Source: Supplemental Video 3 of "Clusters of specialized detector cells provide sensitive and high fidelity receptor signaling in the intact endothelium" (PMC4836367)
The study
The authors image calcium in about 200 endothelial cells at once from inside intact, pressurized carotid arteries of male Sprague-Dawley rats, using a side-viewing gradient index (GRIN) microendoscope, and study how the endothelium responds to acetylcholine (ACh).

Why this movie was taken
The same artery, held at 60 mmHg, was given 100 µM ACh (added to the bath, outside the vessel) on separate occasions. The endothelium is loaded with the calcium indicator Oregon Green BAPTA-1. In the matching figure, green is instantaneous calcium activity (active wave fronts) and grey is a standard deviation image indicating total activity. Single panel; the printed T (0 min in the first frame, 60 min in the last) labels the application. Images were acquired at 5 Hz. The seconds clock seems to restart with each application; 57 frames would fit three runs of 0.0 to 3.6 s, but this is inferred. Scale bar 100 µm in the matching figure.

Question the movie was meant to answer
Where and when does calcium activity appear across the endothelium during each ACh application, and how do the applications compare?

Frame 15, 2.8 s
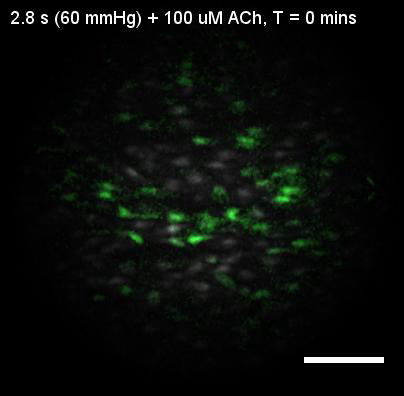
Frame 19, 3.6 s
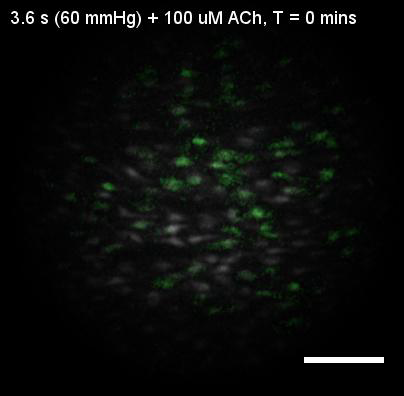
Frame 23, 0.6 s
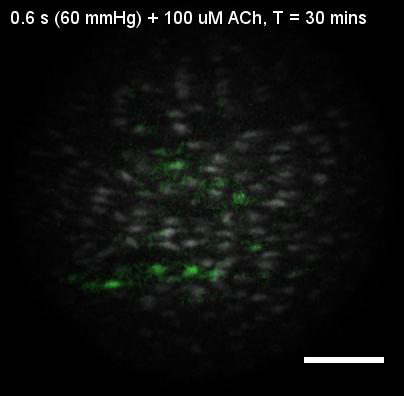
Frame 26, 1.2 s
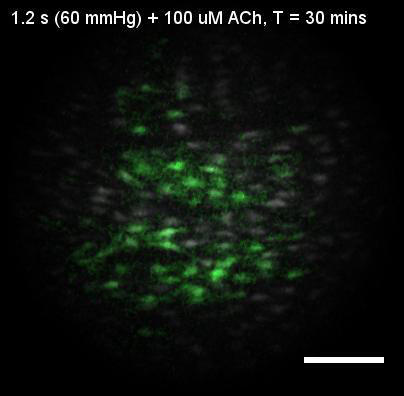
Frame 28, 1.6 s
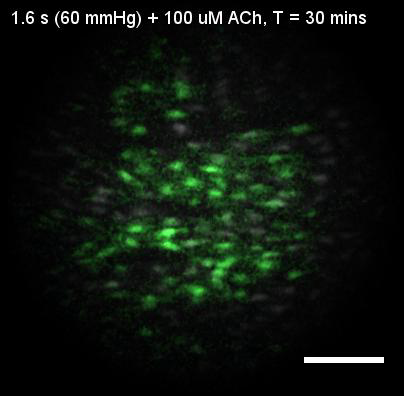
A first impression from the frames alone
Second calcium releases fade from run to run although the first release stays strong. Seen: at 0 min, cells in the central quiet patch fire again from 2.6 to 3.6 s, many clearly; at 30 min only weak signal returns there; at 60 min it stays almost silent. The notes counted about 18 of 29, 9 of 47 and 2 of 51 early cells. Established: in other young rat carotids most endothelial cells oscillate after ACh [PMC5345132]. Inference: first release and re-release can be uncoupled. A large, nearly simultaneous first release could leave stores emptier or IP3 receptors inhibited for longer, or repeated ACh could turn oscillation into a sustained plateau. That would change the calcium pattern driving vasodilator output even though recruitment looks better. A longer cycle running past 3.6 s is the main alternative.

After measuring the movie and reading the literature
Quick second calcium rise missing after third dose
In one rat artery given the same acetylcholine dose three times, a minority of early-responding lining cells showed a quick second calcium rise within four seconds in the first two runs and almost none did in the third, where the paper's own longer traces show a shallower dip and a small rebound rather than silence.

First, what cannot be tested: only one artery was given repeated doses, no other movie repeats a dose, and single-cell fluorescence is not available. No cause can be shown.

Early cells were followed through the three runs, which overlay to under a pixel. Of 44 cells that fired early in every run, 17, 13 and 2 showed a second green rise, with first rises that did not weaken. Many of these rises belong to neighbours: when the light must be centred on the cell itself, the counts are 7, 7 and 0. With equal follow-up, the third run differs from the first and second (p=0.0013 and 0.003) but those two do not differ (p=0.42). A strict noise floor leaves 3, 2 and 0 of 29 and no significance, and averaged over the early area the first run ends no brighter than it began. So what stands is a minority of quick second rises in the first two runs and almost none in the third; a run-by-run fade does not stand.

Green is not calcium. It is a smoothed five-frame subtraction and lights only cells whose signal is rising, so a dark cell may be holding high calcium. The clip is also short: in Video 1, 3% of 118 cells re-fire within 1.8 s and 82% within 4 s.

The source paper's Fig. 6B plots the same runs for longer. By eye, the dip after the first peak is about 27, 24 and 11% and the rebound about 28, 16 and 10%, with the signal staying high and the rebound no later. This supports a smaller second rise, already plotted though not remarked on in the passages read. It does not explain everything: put through the subtraction, these traces predict nearly equal green inside the movie's short window (0.14, 0.14, 0.11), against 0.16, 0.09 and 0.02 measured.

My best explanation, at about even odds, is a more plateau-like third response. Its field-wide first peak is 1.7 times the first run's, and 300 uM looks less oscillatory than 30 uM in Fig. 3D. The later sag of the repeat-2 plateau speaks against a simple stronger stimulus. Loss of synchrony remains open, since these cells drift in phase. Emptied stores or receptor inhibition are untested; the one weak proxy, first amplitude against rebound, gave no support. Earlier work with this method reports reproducible first peaks on repeats. Sixty-second single-cell traces from several arteries would decide.

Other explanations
1. Loss of synchrony between cells (about 20%, can coexist): flattens the Fig. 6B mean; repeat-2 traces still spread widely with a faint notch. Fig. 7C/E show that cells in this preparation oscillate for many cycles and drift in phase. Not excluded.
2. Display, noise and neighbour bleed as the whole cause (about 15%): more than half of the run-1 hits are not centred on the cell, and the effect loses significance at a floor of 20. Against: 7 and 7 self-centred cells versus 0, and Fig. 6B shows smaller rebounds independently.
3. Delay past the clip end (about 10%): the Fig. 6B mean rebound is not later on repeats, but the clip cuts off most rebounds, and the simulation shows that the window is too short.
4. Emptier stores or prolonged IP3-receptor inhibition (about 5%): not tested directly. First amplitude against rebound within runs gave rho 0.33, 0.27, -0.01, none significant (n=22); fluorescence stays high.
5. Bleaching or damage: unlikely, since first peaks rise.

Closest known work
Nearest: PMC4836367, the source (opened): Fig. 6B plots the smaller rebound in the same artery. Left as new: only the matched-cell count and the remark that repeat 2 differs, which the text does not make.
PMC4704526 (opened, passages): same method; repeats after 20 min wash reproducible in active cells and peak (n=5); passages read give no second-peak comparison.
PMC5345132 (opened, passages): oscillations counted over 60 s in rat carotid by age and pressure, not by repeat.
PMC5157078 (opened, passages): repeated flow responses approximately reproducible, minimal run-down; different stimulus.
PMC4705955 (not opened, abstract opening only): oscillations run down when PIP2 resynthesis is blocked; another receptor system.

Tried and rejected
Run-specific cell sets (30/84, 28/87, 12/121) replaced by matched cells. Progressive three-step fading rejected after the self-centred check (7, 7, 0 of 44). Simple delay disfavoured by Fig. 6B. First amplitude as predictor of less re-firing not found. Misregistration rejected. Video 2 rejected as a re-firing test. One script failed on a syntax error and gave nothing. Seven literature searches, limited to titles and abstracts, found no paper on run-to-run change of the second peak in intact endothelium.

